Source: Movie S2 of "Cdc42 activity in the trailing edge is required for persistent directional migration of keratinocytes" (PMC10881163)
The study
The authors film activity sensors for the Rho GTPases Rac1, Rho and Cdc42 in migrating normal human epidermal keratinocytes (NHEK), compare them with other cell types, and test what Cdc42 does in cell migration.

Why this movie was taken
It is a test of the Cdc42 sensor using Cdc42 depletion. Three panels each show a motile keratinocyte on fibronectin-coated glass: left, non-targeting control siRNA (NT); middle, Cdc42 siRNA #5; right, Cdc42 siRNA #6, a second, distinct sequence. Measurements were made 72 h after siRNA treatment. All cells express mCherry-WASP-GBD, a translocation sensor that binds active Cdc42. Live TIRF imaging shows signal close to the glass. The single sensor channel is false-coloured; the scale appears to run from black/purple (low) through orange to yellow/white (high). Frames are 20 s apart (3/min), and the printed clock runs from 00:00 to 22:40 min:sec. Scale bar 10 µm.

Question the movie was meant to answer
How are the level and distribution of the Cdc42 sensor signal in moving keratinocytes over time, and do they differ between control and Cdc42 siRNA-treated cells?

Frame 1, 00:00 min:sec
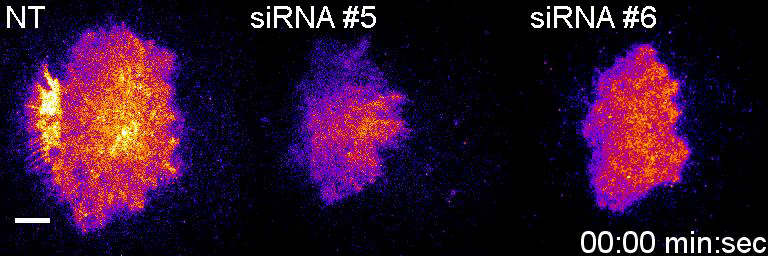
Each keratinocyte is a single migrating epidermal cell gripping fibronectin through integrins, and its Cdc42 cycles between an inactive GDP-bound state and an active GTP-bound state on membranes. Known work links active Cdc42 to WASP-family proteins, actin assembly and polarity. Here the WASP-GBD fragment binds active Cdc42, so local sensor enrichment at the basal membrane should report activity. Unbound cytosolic sensor also lies within the TIRF field, however, so overall brightness depends too on expression and on how closely the cell hugs the glass. If the enrichment reflects Cdc42, two distinct siRNAs should both reduce it.

The control cell is already polarised: the sensor concentrates in a band along one lateral edge, from which thin fibres project, with a second, more diffuse rise beneath the cell centre. The fibres may be retraction fibres, making this the trailing edge, but one frame cannot give the direction of travel. Neither siRNA-treated cell has such a band. In the #5 cell the signal is low and grades toward the opposite side; in the #6 cell it is moderate and broad, with a weaker margin on the side where the control is enriched. That residual signal could be unbound sensor or remaining Cdc42. The missing edge enrichment, more than dimness, fits depletion.

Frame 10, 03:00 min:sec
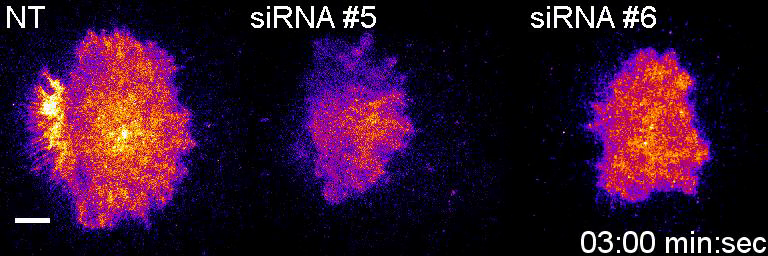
The control keratinocyte is moving away from its sensor-rich edge, which supports reading that edge as the rear. The opposite margin extends by roughly 2-3 µm in its middle and about twice that lower down, while the band stays bright, shifts only slightly and becomes more separated from the body by a dimmer zone, with its fibres still trailing outward. Persistence over three minutes suggests that Cdc42 is continually reactivated or retained there, though membrane folding or close contact at the rear could add signal. In many other cell types, active Cdc42 is associated with the front.

The #6 cell also advances, pushing out lobes on the side facing away from its weak margin, the lowest by about 6 µm, while its opposite lower corner retracts. Its sensor signal stays broad, with small, changing patches but no rear band. Protrusion, probably driven by actin assembly, therefore continues without that enrichment.

The #5 cell advances too: its dim, probably thin upper region pushes forward by 5 µm or more, the brighter margin below gains 1-2 µm, and the cell's centre moves about as far as the control's. It gains no band.

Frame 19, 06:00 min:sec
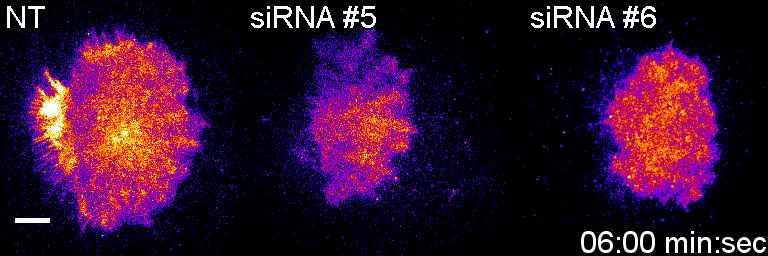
The control keratinocyte keeps its rear anchored while its front advances, so the cell lengthens along its direction of travel. The front gains about another 3-4 µm, but the outer end of the rear barely moves. Sensor enrichment there condenses into a brighter upper cluster with a prominent projecting fibre, while the lower band thins. Sustained Cdc42 activation could explain this, but gathering of membrane into a narrowing tail would also concentrate the sensor. A modest new strip along the upper margin may be local Cdc42 activity or closer contact.

The #6 cell translocates as a whole: the indentation between its forward lobes fills by several micrometres, and the rear withdraws roughly 4-5 µm, leaving only faint residue. Its broad sensor signal never consolidates at that retracting edge, so rear retraction alone does not produce the control's band. In this cell, retraction appears possible without strong sensor enrichment. The #5 cell creeps forward by only about 1 µm, mainly by filling out its lower front and drawing in parts of its rear, again without a band.

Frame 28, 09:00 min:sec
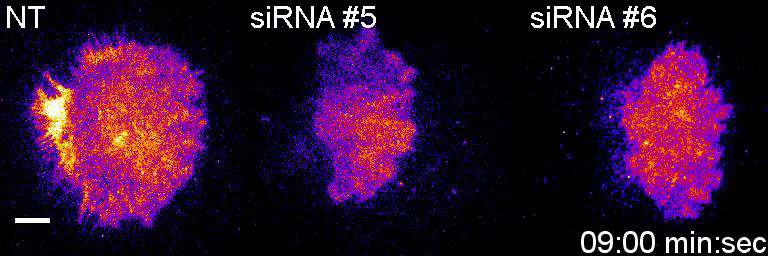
The #6 cell keeps crawling without a polarised sensor band: the upper half of its front advances by 3-5 µm, the lower half by only 1-2 µm, and most of its rear withdraws by 3-5 µm, so the cell as a whole moves at about 1 µm/min. Its lower end also pushes out about 4 µm in a lobe that stays dim compared with the cell body, so this protrusion is not marked by sensor enrichment; the lobe is probably thin, with less cytosolic sensor above the glass. The retreating rear leaves a faint fringe, probably adherent membrane remnants or fibres, and again gathers no strong signal.

The control cell advances mainly where its front had lagged, its upper forward margin by about 4-5 µm, leaving a smoother, broader leading edge. Its rear creeps in by about 1 µm, carrying the bright cluster and projecting fibre with it, consistent with sustained local Cdc42 activation, although anchored, crowded membrane remains possible. Its central signal dims by about 15%, whereas the rear does not; bleaching or a looser fit to the glass could explain this as well as lower activity.

The #5 cell remains dim but creeps forward by 1.5-2 µm, starting to draw in the lower flank of its rear.

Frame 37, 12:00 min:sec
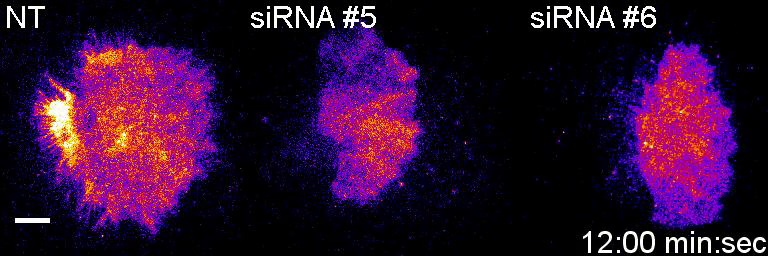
The #6 cell now shifts its protrusion downward. The upper half of its front stalls or pulls back slightly while the middle and lower parts gain about 3 µm, and its rear withdraws by 3-6 µm along most of its length, so the upper half narrows. At the lower end the tapered lobe roughly doubles in width and flattens into a broad, dim sheet, probably thin lamella built by actin assembly. The shape change may signal a turn. A few small puncta stay fixed over the glass as the rear edge closes on them; adhesion-linked membrane or substrate debris would explain them, and they are not a growing band.

The control cell again moves its rear cluster and projecting fibre by only about 1 µm while its front creeps forward by about 2 µm, more at its lower part. The cluster becomes slightly more compact and better separated from the body, strengthening the picture of a tethered tail with sustained Cdc42 activity, although membrane crowding is still not excluded. The #5 cell gains about 1 µm at its front and pulls in the lower flank of its rear, leaving a notch there, and remains without rear enrichment.

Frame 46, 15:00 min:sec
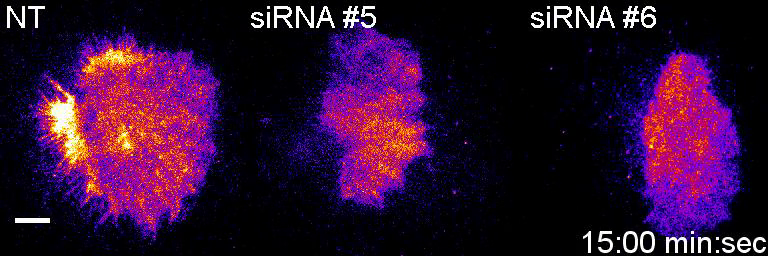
The control keratinocyte now builds up sensor at a second site. The strip along its upper lateral margin, modest since 06:00, brightens, most clearly in these three minutes, and reaches outward with short fibres. The original rear cluster stays bright and creeps in by only about 1 µm, and the front gains about 1 µm on average. The strip's localised rise, while the body signal hardly changes, argues against a uniform change in sensor level and fits Cdc42 being activated at another non-leading edge, though closer contact or folded membrane could contribute.

The #6 cell supports the suspected turn: its upper tip retracts about 3 µm as its dim lower sheet keeps spreading, and rear and front each shift about 1-2 µm forward. Sensor looks slightly denser near the retracting margin and upper tip, but far weaker than in the control; compaction of a shrinking region or residual Cdc42 could explain it.

The #5 cell keeps creeping: its front gains about 2 µm and its rear withdraws by about 1 µm, still without edge enrichment.

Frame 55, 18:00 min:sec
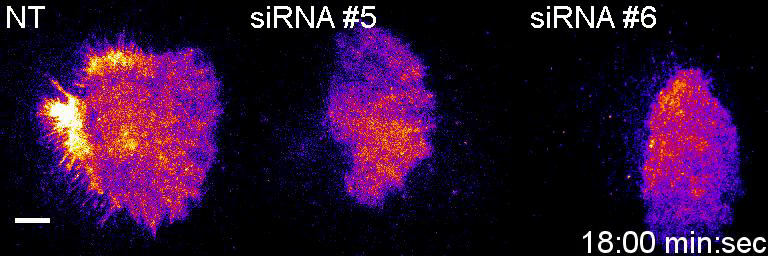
The #6 cell continues its turn, now retracting mainly from its upper tip, which withdraws steadily by about 4-5 µm while the lower part of its former rear and its front flank nearly stop. The tip is thus becoming the new rear, although advance of the dim sheet at the opposite end cannot be measured because the clock covers it. A moderate sensor patch just behind the retracting tip stands out more clearly against a dimming body; residual active Cdc42 or thickening of the compacting cell could explain it, but it remains diffuse and far weaker than the control's rear.

The control cell keeps its bright rear cluster and fibre nearly in place, and the cluster's lower arm broadens toward the body. Below it, the margin pulls inward, leaving more fibres trailing, which supports their reading as retraction fibres. The upper strip holds the level it had reached instead of rising further, so it now looks like a lasting second enriched edge, not a flicker. The front gains only about 1 µm.

The #5 cell creeps forward by about 2 µm at both front and rear, its front becoming smoother, without edge enrichment.

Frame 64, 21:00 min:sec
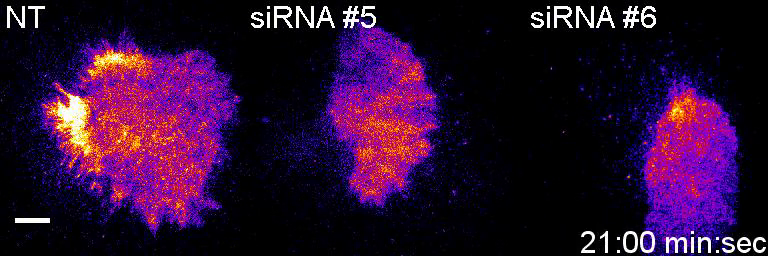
The #6 cell completes the shift of its rear to the upper tip, which retracts by about another 5 µm and leaves a faint fringe on the glass. The diffuse sensor patch there condenses by 20:00 into a smaller, brighter spot that stays with the retreating end. Incomplete knockdown could leave enough active Cdc42 for a weak rear enrichment, but membrane and cytoplasm crowding into the narrowing tip could also produce it. The spot reaches about twice the cell's own interior signal, so its contrast is not trivial, but it is dimmer than the control's cluster and covers roughly a quarter of the area.

The control cell resumes protrusion, its upper forward margin advancing by about 4-5 µm as an uneven, dim lobe, while a small spike extends from its lower front. Its lower rear flank lets go, mostly after 20:00: it pulls in by 4 µm or more, and small sensor-rich islands are left among the fibres as the edge withdraws. At the cluster itself the outer end creeps in by 1-2 µm and the lower arm thins, yet the core stays bright. The upper strip persists. Sensor thus remains enriched away from the advancing front.

The #5 cell barely moves; its interior signal rearranges into faint streaks without edge enrichment.

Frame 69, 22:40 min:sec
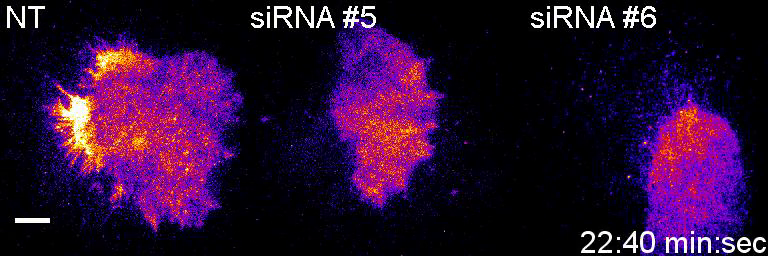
The #6 cell keeps pulling in its new rear, faster than before at about 4 µm in 100 s, and leaves fine fibres on the glass. Its bright tip spot fades and spreads into a diffuse patch as the tip becomes blunter, so this enrichment is short-lived. Transient crowding in the formerly narrow tip would fit, as would a brief pulse of residual Cdc42 activity.

The control cell still holds its rear cluster. Short bright fibres increasingly fringe the cluster's lower arm, while the lower rear flank retracts further and leaves one sensor-rich remnant nearly cut off from the body. The upper strip stays enriched, and the front gains only about 1 µm. The #5 cell extends small spikes at its front, without edge enrichment.

Over the movie, only the control sustains strong rear enrichment, supporting Cdc42 dependence of the signal. Both depleted cells still migrate: the #5 cell at about 0.4 µm/min, close to the control's 0.5, and the #6 cell at about 1 µm/min. One cell per condition therefore cannot establish how Cdc42 affects migration.

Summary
Keratinocytes crawl by extending a front and releasing a rear from fibronectin. WASP-GBD gathers where active Cdc42 sits on the membrane, above a background of unbound sensor. The control cell keeps a strong sensor band at its rear from 00:00 to 22:40 while its upper front advances roughly 16 µm. The rear creeps forward 7-8 µm, about a third of that after 18:00, and the band travels with it. Retraction fibres trail from it, and its lower flank lets go after about 20:00, leaving sensor-rich remnants. A second site on the upper margin is modest at 06:00, brightens mainly between 12:00 and 15:00 and then persists.

The #6 cell translocates sideways until 12:00, then turns, making its upper tip the new rear by 21:00; only a small sensor spot forms there, for about two minutes. The #5 cell creeps forward about 10 µm, nearly as far as the control's centre (11 µm), without a rear band. Protrusion and retraction therefore continue without strong rear enrichment.

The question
The movie answers it partly. Distribution differs clearly: the control concentrates sensor at its rear throughout and later at its upper margin, whereas both depleted cells keep a broad signal, in #5 somewhat denser toward its front. Agreement between two siRNAs supports Cdc42 dependence of the enrichment. Level is less certain. The displayed body signal starts highest in the control, slightly lower in #6 and lowest in #5, but falls by about a quarter in the control and #6 and hardly in #5, so that #5 nearly matches the control by the end. Overall brightness is thus a poor guide to Cdc42 activity; expression, cell contact, bleaching and display scaling affect it, and the control's rear saturates the display, so its enrichment is underestimated. With one cell per condition and no knockdown measurement shown here, the size and consistency of the effect remain unknown.

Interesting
1. The control's sensor is enriched at the rear, not the advancing front. The location is certain. Cdc42 may be activated or retained there, and the cause is only moderately certain, because folded membrane could contribute. Against a general membrane or contact effect, the study's companion movie of other keratinocytes shows a Rac sensor enriched at the front, a Rho sensor mostly under the body, and again the Cdc42 sensor at the rear. Co-imaging a membrane marker and a GBD mutant unable to bind Cdc42 would settle it; local optogenetic activation or inhibition would test function.

2. A second enriched site at the control's upper margin strengthens and lasts to the end. It could mark a future rear or a flank where protrusion is suppressed. The rise is clear, its meaning speculative. Longer tracking could test whether such sites predict retraction or turning.

3. The #6 cell makes its upper tip a new rear, with a sensor spot that condenses by 20:00 and spreads by 22:40. Residual Cdc42 or crowding in the narrow tip could explain it; confidence is low. WASP's CRIB domain can also bind constitutively active Rac1 when Cdc42 is not competing, though it appears Cdc42-specific under more physiological conditions (PMC10234108), so Rac binding is a less likely third source. The turn itself fits the study's caption that depletion decreases directional migration, but one cell cannot show it. Knockout with rescue, a volume marker and tracking of many cells would test whether Cdc42 stabilises the rear and direction.

